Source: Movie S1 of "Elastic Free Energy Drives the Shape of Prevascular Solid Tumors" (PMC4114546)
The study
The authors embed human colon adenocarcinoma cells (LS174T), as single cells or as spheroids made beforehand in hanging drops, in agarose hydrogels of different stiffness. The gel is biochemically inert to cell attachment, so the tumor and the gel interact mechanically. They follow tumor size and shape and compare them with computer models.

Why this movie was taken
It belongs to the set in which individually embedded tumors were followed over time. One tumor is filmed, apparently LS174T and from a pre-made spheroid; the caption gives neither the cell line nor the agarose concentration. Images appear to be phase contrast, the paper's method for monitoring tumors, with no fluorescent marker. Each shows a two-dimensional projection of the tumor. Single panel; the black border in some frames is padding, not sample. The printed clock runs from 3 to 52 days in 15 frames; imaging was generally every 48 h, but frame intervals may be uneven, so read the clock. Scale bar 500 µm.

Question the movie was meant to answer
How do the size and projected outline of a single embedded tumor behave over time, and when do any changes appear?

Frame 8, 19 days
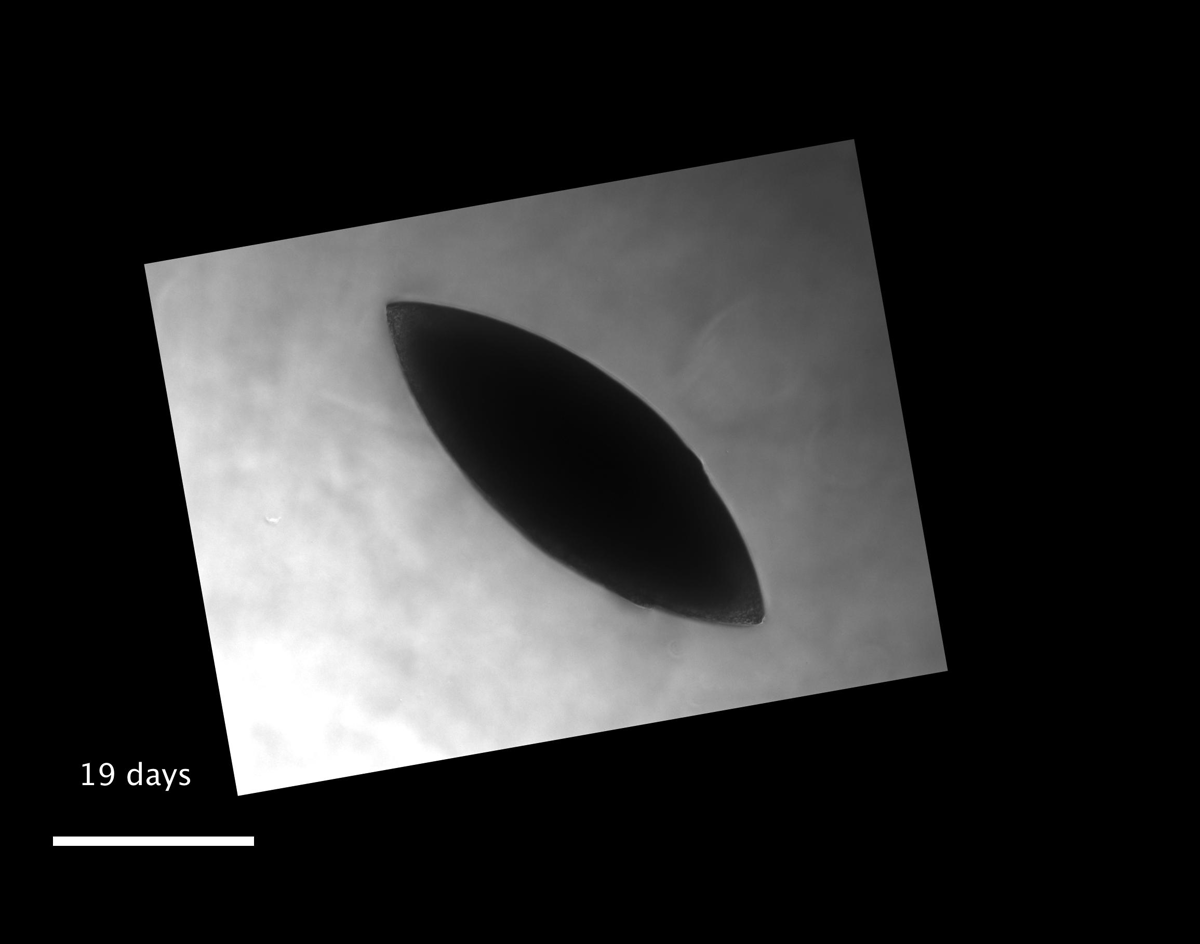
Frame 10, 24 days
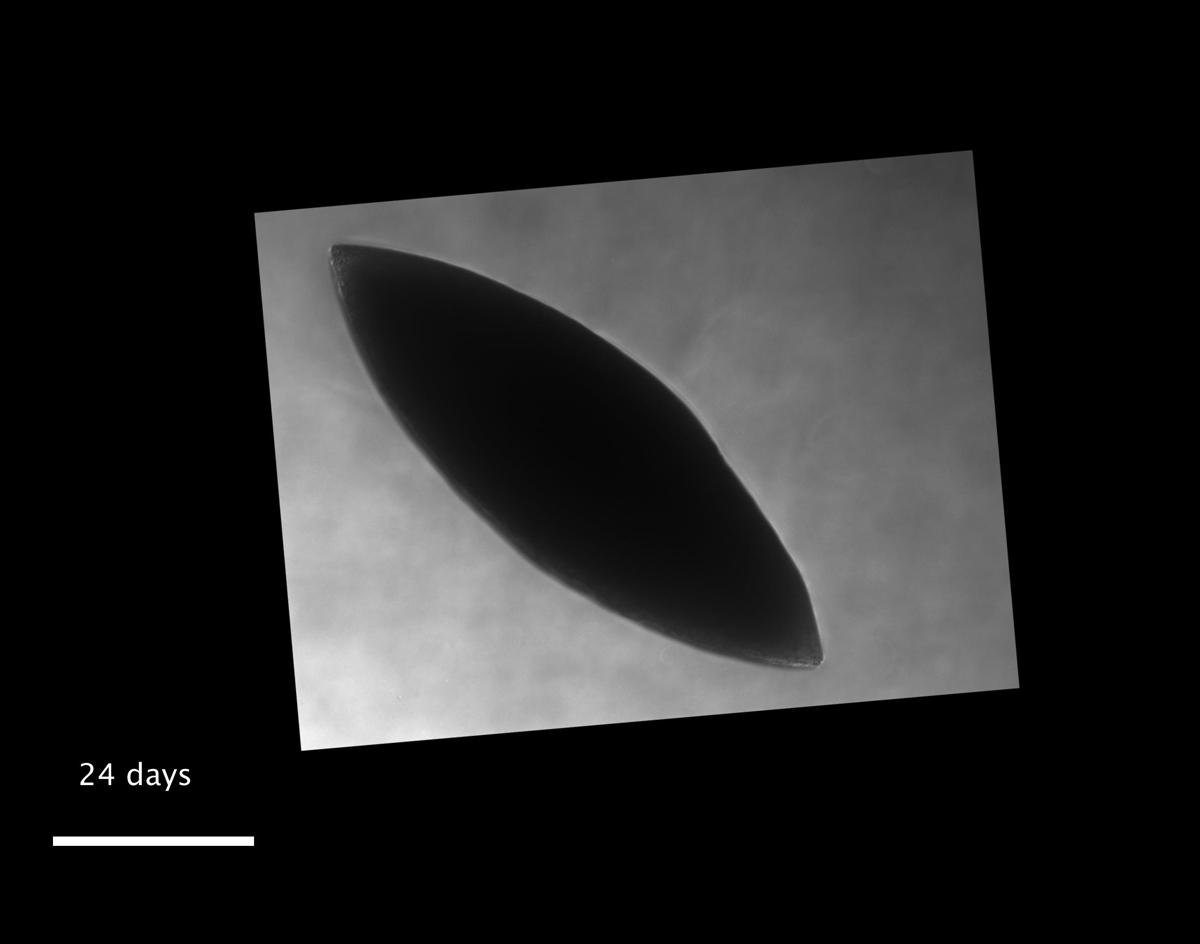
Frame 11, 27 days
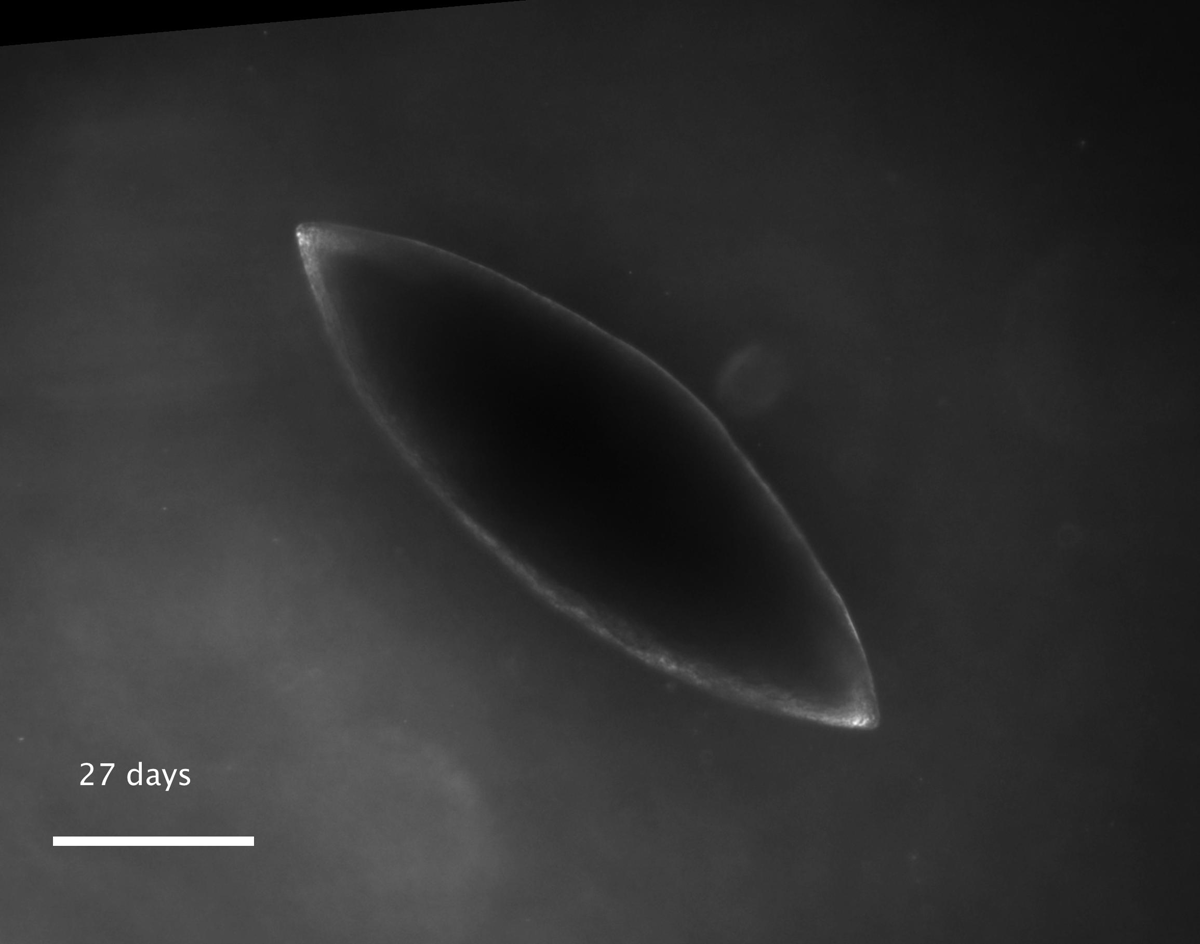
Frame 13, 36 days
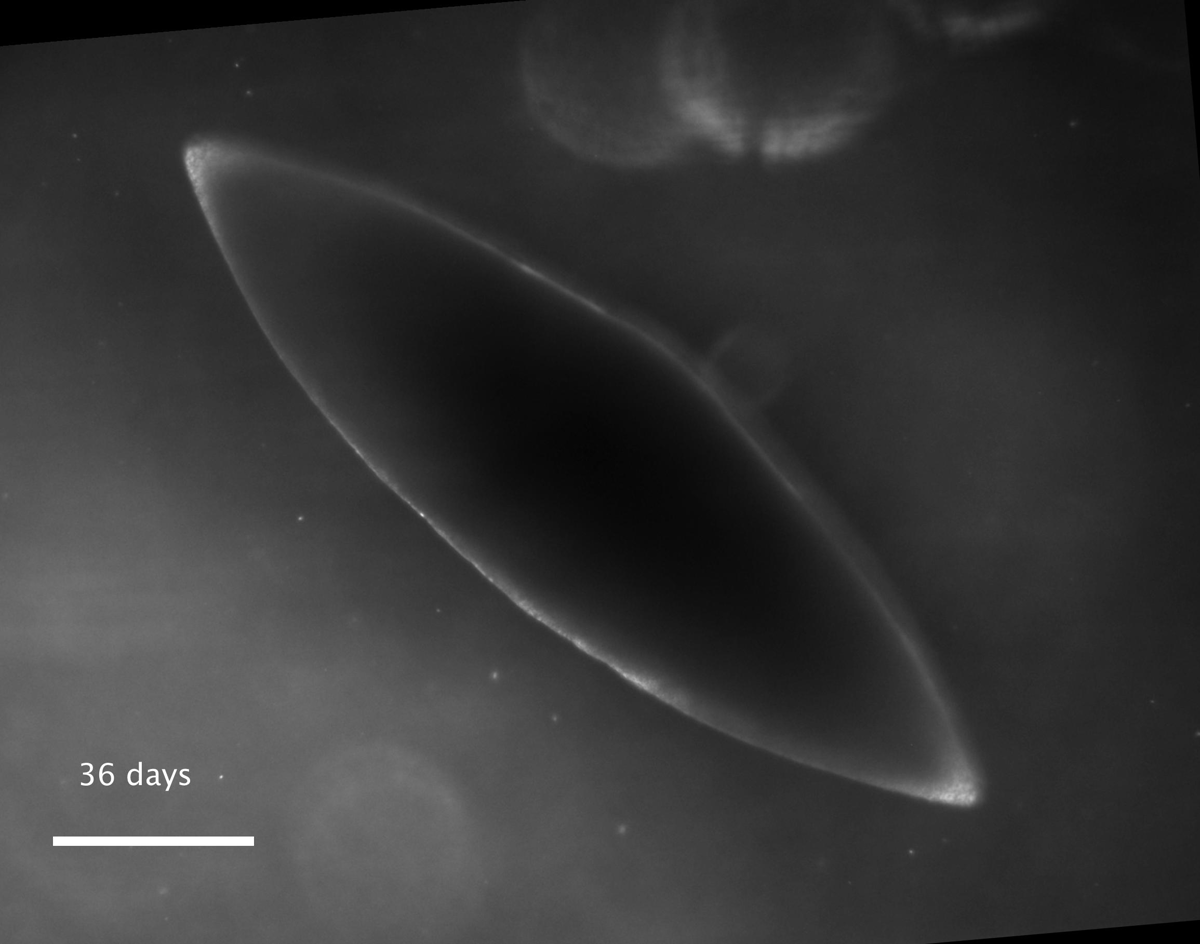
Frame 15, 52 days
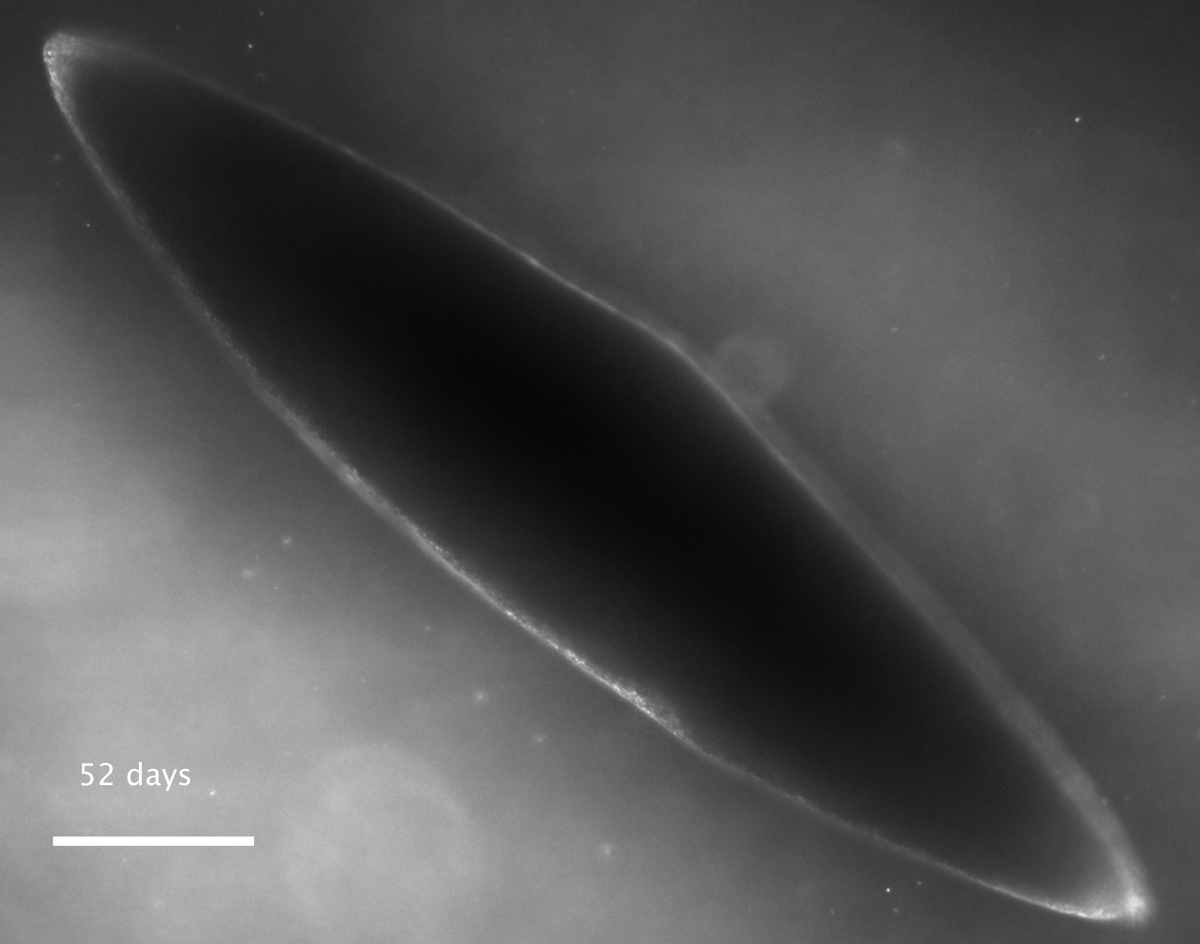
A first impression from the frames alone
Gel specks beside the flank keep their spacing along the tumor while the tumor lengthens by a third. Seen: several specks recur at 36, 39 and 52 days in the same pattern. Two lying roughly 0.6 mm apart along the flank keep nearly the same separation, although tumor length rises from about 2570 to 3500 µm. Their gap to the flank also stays about the same, and in the registered frames they shift mostly at right angles to it. Inference: the gel beside the flank is carried aside without being stretched along the axis, so the tumor lengthens by opening or occupying new gel ahead of its tips. This in-gel control is independent of the soft flank landmark in the notes. Specks could lie out of plane, and residual registration error affects absolute shifts but hardly their spacing.

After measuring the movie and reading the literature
Tumor edge passes gel specks without pushing them
Tiny specks trapped in the gel are pushed sideways but hardly forward while the tips of a growing lens-shaped tumor travel past them, as if the gel opens at the tumor's edge instead of stretching with it, although the source paper reports no growth-induced cracks.

Not tested, and stated first: no intact-gel displacement field was computed, no split was imaged ahead of the tumor, and speck depth was not measured. The motion below is seen; the opening of the gel is inferred.

A tumor growing in an intact elastic gel should carry the gel at its tips forward and, if bonded, stretch the gel along its sides. Do the specks beside this tumor show that?

The observation holds. The reader's pair stays 624.5, 624.7 and 620.8 µm apart while the tumor lengthens from 2567 to 3502 µm. Across 33 specks, axial strain between 39 and 52 days is about 0.5% on each side, against 28% for the tumor. Flank specks move along the normal, oppositely on the two sides and less far away, so the method does detect real motion and dust on the optics is unlikely. Matching recovers 24 of 42 specks against 0.6 by chance; 18 were not recovered. One measurement does not fit simple contact pushing: the gap to the flank widened by up to 27 µm.

The tips say more. All 5 tracked specks lying beyond a tip at 39 days were behind it at 52 days, though none lay exactly on the axis. Eleven of 11 specks near the tips moved sideways by 10-47 px and at most 6 px axially, while the tips advanced 142-161 px. Narrow speck widths make it unlikely that the tumor only passed above or below them (inference).

Movie S2 gives the face-on view. Its tumor grows 44% in diameter while the speck field changes scale by -0.4%; 2 of 2 specks that the rim approached were not pushed. None was followed past the rim.

Sideways opening seen edge-on and no outward push seen face-on fit a disc-shaped opening filled by tumor. Slip along the inert gel could explain the flanks, but not easily the tips. The movies do not separate a fresh crack from an old weak plane; early frames are too poor.

The source paper does not report the specks. It models an unbroken gel and says no cracking was detected; its Figures S1 and S7 could not be displayed. Cheng et al. had already described planar cracks in agarose with oblate spheroids inside, and a 2024 paper assumed such a crack without seeing it. The mechanism is known in kind. New is tracer motion over time in two tumors of a study that rejected it. Beads imaged in 3D at the rim would settle it.

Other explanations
1. Pre-existing gelation crack or weak plane opened by the tumor: 20-25%. For: File S1 says such cracks occur. Against: no trace on the tumor axis at 3-14 d, but contrast is poor, a weak test. A faint line left of the tumor, pointing at a different angle, is unexplained.
2. Intact gel deforming elastically, with or without slip at the inert interface: about 10%. Against: near-zero axial motion beside advancing tips. For: not modelled here, and slip alone would explain the unstretched flank, though not the tips.
3. Specks on dish, optics or another plane: about 5%. Against: opposite motion on the two flanks, smaller far away; narrow widths. If the tumor is a disc, BR1 would need to be about 0.86 mm out of the mid-plane not to be passed, and would be strongly blurred (inference).
4. Registration or scale: under 3%. Spacing is free of translation and rotation; a uniform scale error cannot move one direction only.
5. Gel weakened or dissolved at the tip: about 5%; agarose is not a mammalian enzyme substrate (established knowledge).
6. Wrong matches: under 3% overall (24 of 42 against 0.6).

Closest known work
PMC2645686 (Cheng 2009; passages opened), the nearest: agarose failed under tension from growing spheroids, giving planar cracks, and spheroids within cracks were oblate; beads gave gel strain. Same: gel failure with oblate shape. Left as new: tracked markers over time showing tumor tips passing gel, in another cell line and in movies from a paper that denies cracks.
PMC11538219 (2024; passages opened): discoid macrophage spheroids; a microcrack is assumed in the model, 'we did not directly observe crack formation'.
PMC4114546 (source, opened): denies cracks.
PMC10875056 (word search only): no match for crack terms.
PMC7101206 (abstract only): cavity growth by distributed damage without fracture, a possible other form of gel failure.

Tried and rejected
Rejected by measurement: specks stretching with the tumor (1 of 42 matched), specks fixed in the frame (8 of 42); outward spread of gel in S2 (scale 0.996). Searched for a pre-existing crack at 3-14 d: none on the axis, weak test. Not used: the S2 tracker where it jumped to the rim (a after 22 d; b, c, h, i, n, o; f, g, j at 30 d); flank detection near the tips; ellipse fit at 52 d, which failed; the 31→36 d link, because focus changed. Not run: an intact-gel simulation.

